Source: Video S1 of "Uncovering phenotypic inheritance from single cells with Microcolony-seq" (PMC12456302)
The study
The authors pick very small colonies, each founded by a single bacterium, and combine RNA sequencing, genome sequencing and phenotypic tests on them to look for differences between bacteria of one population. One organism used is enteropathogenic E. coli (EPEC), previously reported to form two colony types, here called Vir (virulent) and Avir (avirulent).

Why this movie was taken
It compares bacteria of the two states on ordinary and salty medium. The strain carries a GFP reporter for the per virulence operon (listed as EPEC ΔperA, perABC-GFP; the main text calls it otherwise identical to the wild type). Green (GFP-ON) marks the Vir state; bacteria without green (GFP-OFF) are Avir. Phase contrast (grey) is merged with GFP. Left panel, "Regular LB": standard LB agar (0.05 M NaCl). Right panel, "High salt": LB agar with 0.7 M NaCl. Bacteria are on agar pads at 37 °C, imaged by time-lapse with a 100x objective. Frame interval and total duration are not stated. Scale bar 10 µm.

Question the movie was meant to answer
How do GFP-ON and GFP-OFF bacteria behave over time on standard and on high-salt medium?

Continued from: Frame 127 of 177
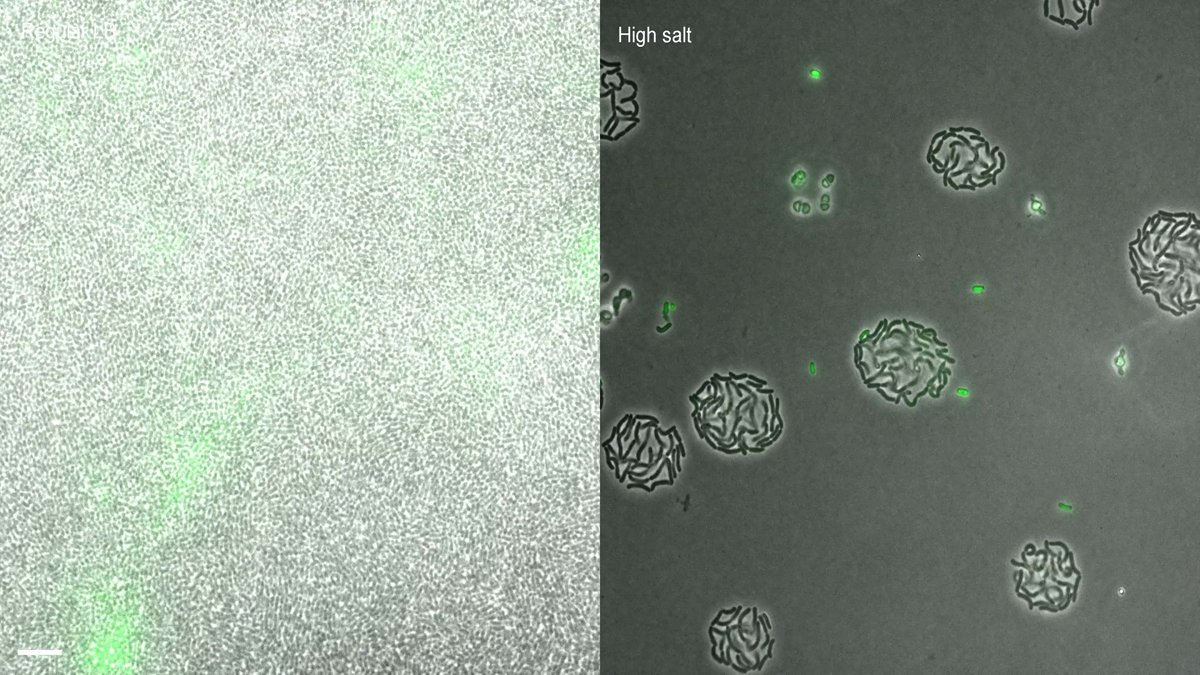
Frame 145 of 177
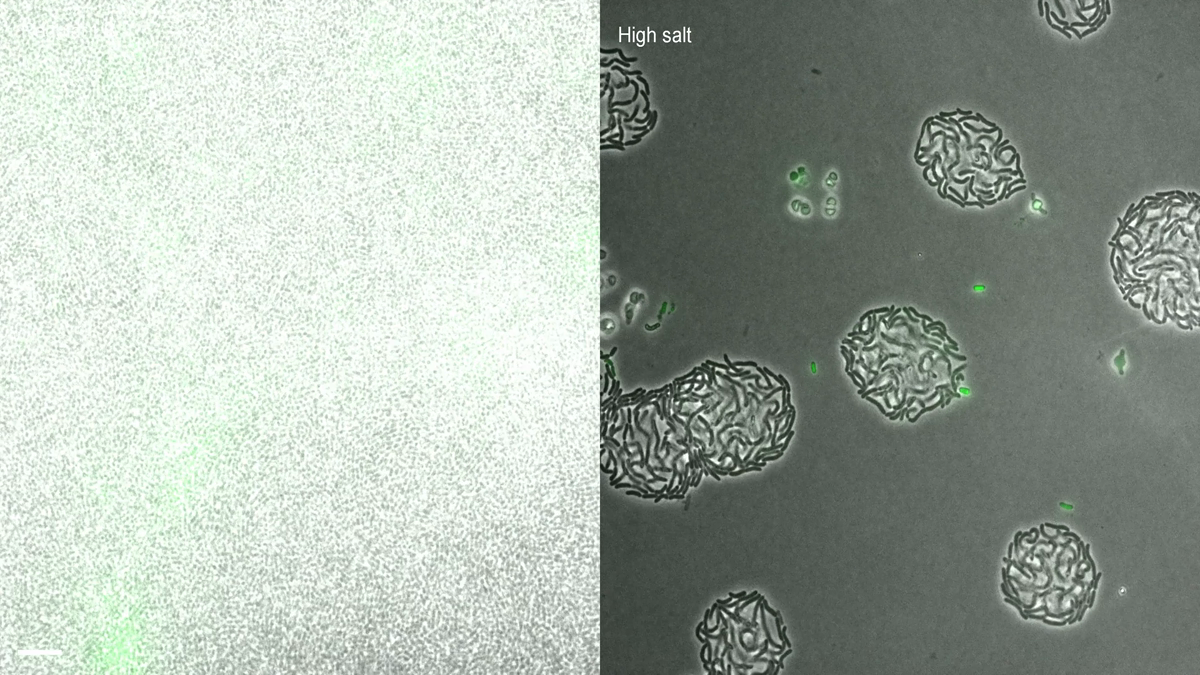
On high salt, the dark lineages keep dividing while Vir cells that arrested or stalled continue to be lost. Most free microcolonies roughly double in area, and two meet and fuse as rods along their margins are pushed together. The central Vir-derived colony gains only about 1.6-fold and keeps weak GFP; slower growth or early stacking could explain the smaller spread.

One isolated bright Vir cell loses its signal in a single step, leaving a small dark remnant, so its envelope probably failed. The rounded, paired cells founded by the bright pair turn paler and hollow-looking, as if cytoplasm were lost or drawn away from the wall, and swollen cells of the failed lineage at the field's edge do the same, which strengthens the case for death after a few divisions. Other bright Vir cells persist undivided, one now touched by the central colony.

The brighter, hollow-looking cell on that colony's edge fades within a few frames, too fast for dilution, so it probably leaked; its brightness marked a stalled member of the lineage rather than continued per expression.

On regular LB, near-saturated phase contrast hides the remaining GFP, so its fading cannot be called switching.

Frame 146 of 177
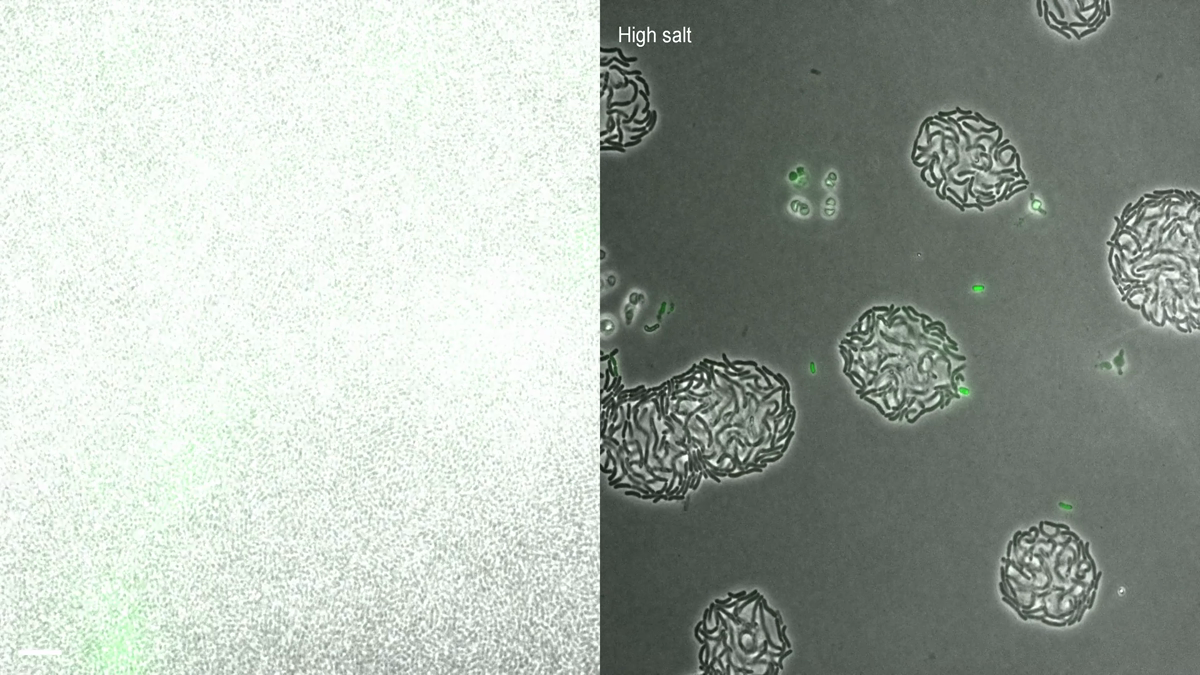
On high salt, one more stalled GFP-bearing Vir cell ruptures. The irregular cell near the large colony at the field's edge had earlier elongated and then bulged at mid-cell instead of dividing. One frame ago the bulge was still compact inside a bright surround; now the surround is lost and a rounded body of cytoplasm lies beside it, still carrying GFP. The wall has probably given way at the bulge, letting turgor push out a bleb that membrane still encloses, because the reporter has split between two bodies rather than vanished. Neighbouring bright Vir cells look unchanged, including the one against the central colony, so a focus shift does not explain it. This adds to the attrition of cells that started and failed, not to switching.

The dark microcolonies widen only marginally, as expected over one step of slow growth, and no lineage gains or loses reporter signal detectably.

On regular LB, the lawn brightens abruptly without visible rearrangement of its cells. One step is too short for thickening, so focus or exposure is likelier, and the paler GFP patches still say nothing reliable about per expression.

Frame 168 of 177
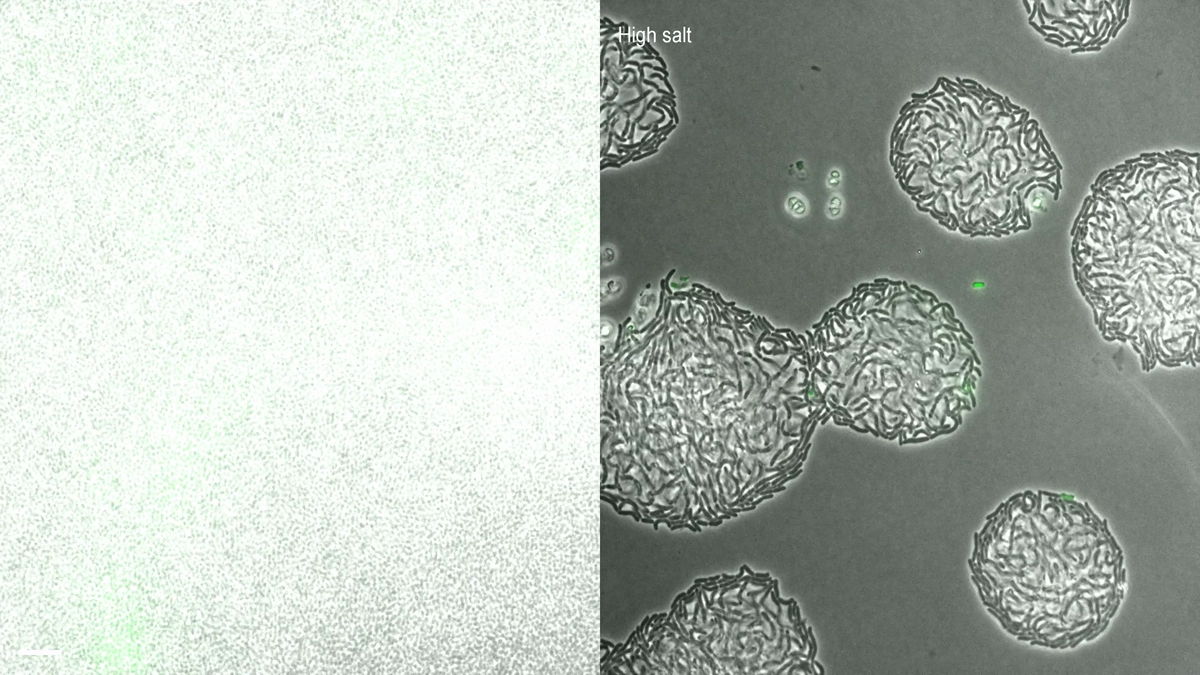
On high salt, the dark microcolonies keep growing and now overrun the arrested Vir cells. Two isolated colonies expand about 2.3-fold, while the central Vir-derived colony still spreads less and keeps a weak GFP haze, strongest on the side away from the fused pair. The fused pair rounds into one mass, probably because dividing rods fill the notch between them, then meets the central colony and traps a bright Vir cell at the junction.

The trapped cell loses most of its signal within a few frames of contact; leakage, compression or optical blurring fits better than dilution, since it did not visibly divide. The one at the central colony's far margin fades more slowly as rods close around it, so being covered or blurred may explain more of its loss. One isolated Vir cell stays bright and undivided, so arrest need not bring rapid lysis. The last GFP-bearing member of the group founded by the bright pair fades to dark fragments.

The ruptured cell and the bleb it pushed out kept GFP for several frames, then emptied together, leaving grey ghosts: the wall had failed first and the membrane barrier gave way later. Regular LB still yields no readable switching.

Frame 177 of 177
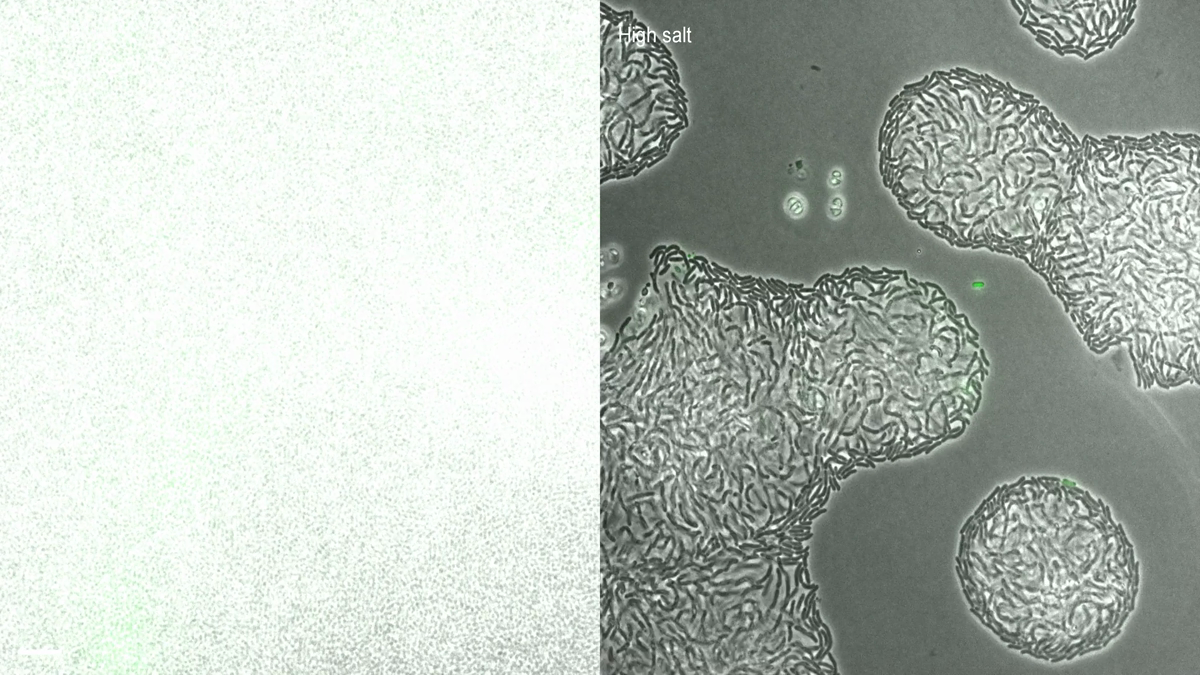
On high salt, the dark lineages have shifted from isolated colonies to merging sheets. Two further contacts form, one between the two large colonies beside the remaining bulged Vir cell, the other between the central mass and a neighbouring colony. Dividing rods then fill the notches within a few frames, probably because growth pressure finds least resistance there. Rods line up along the newest seam, and the weak GFP haze stays on the central colony's side of the older one, so merging has not mixed the lineages much. The free-standing colony gains about a third in area, so growth continues without a clear slowdown.

The Vir cell trapped at the older seam fades into diffuse haze, and the bulged cell loses its last signal as the two large colonies close around it. The isolated bright cell still does not divide and keeps most of its GFP, though it dims slightly; it could be dormant, or dead with an intact envelope.

Regular LB remains unreadable. While it could be read, Vir lineages stayed GFP-positive despite slower growth; under salt, bright cells arrested, failed after starting, or grew while dimming. Every salt founder that could be read at the start carried GFP, so these dark colonies darkened during the movie. Whether they are stably Avir needs testing beyond this movie.

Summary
Genetically alike EPEC hold two states, probably through PerA feedback on its own operon with PerB [PMC5295817], and salt changes how that inheritance plays out. Times are frame numbers because the interval is unknown.

On regular LB both states divide by frame 24. Avir lineages outgrow Vir ones by frame 40 (area doubling about every 6–8 frames against 11–15), and by 85 their long rods form a sheet around Vir colonies. These compact colonies stay GFP-bright, and their total signal rises about fivefold between 40 and 80, so new synthesis offsets dilution. One founder that began bright settled at lower output and grew almost as fast as Avir. From about 105 crowding spoils the readout, and by 145 it is unreadable.

On high salt, every readable founder starts GFP-positive, three weakly. Elongation shows by 24, and a dim founder divides first, about 42; bright founders follow by about 48–56. By 85 several lineages are curved, nearly dark rods, two elongated cells have bulged at mid-cell, and others stay bright and undivided. By 145 the dividing lineages are discs and several cells have lost signal in single steps. By 177 most discs have merged, with weak haze in the central colony.

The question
The movie answers partly. On regular LB, Vir and Avir mostly breed true, with Avir growing faster (24–85). On high salt, GFP-positive founders stay bright and arrested, start and then fail, or grow while darkening. Total GFP per growing salt lineage stays level or drifts down while area rises many-fold, whereas LB Vir colonies keep adding GFP. Dilution thus accounts for the darkening, with little net synthesis to replace what is shared out. A non-growing salt cell held its signal within about a tenth from 24 to 160, so bleaching is minor. Early display clipping and very faint late signal limit these totals. Salt therefore probably lowers reporter output, but generally impaired protein production would look alike. In earlier work a comparable reporter sat on a low-copy plasmid [PMC5295817]; if so here, plasmid loss is another route to darkness. I saw no Avir-to-Vir switch. With no clear GFP-OFF founder on salt and no return to LB, the movie neither shows how Avir founders fare there nor proves stable switching.

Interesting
1. Salt-grown rods curve and stay end to end, forming rings (56–105). This could reflect altered wall growth or delayed daughter separation. The shape is clear; the cause is a guess. Image septa and new wall with fluorescent D-amino acids, and replace NaCl with equal-osmolarity sorbitol.

2. Growth on salt can itself precede failure. Two cells elongate and then swell into a mid-cell sphere (from about 63–70); one pushes out a GFP-bearing bleb at 146, and both bodies empty about 154. A bright pair divides by 85, then rounds into paired, hollow, ghost-like cells (105–168). A wall weakened at the division site could explain this; the shapes are clear, the cause is not. Combine a wall label with a membrane-integrity dye, and ask whether starting GFP predicts fate.

3. On regular LB, Vir cells are shorter and their colonies more compact than Avir (40–85). Slower growth or pilus adhesion could explain this. I am fairly sure of the difference, despite glare. Measure membrane-stained cells, compare a bfpA mutant, and match growth rates.

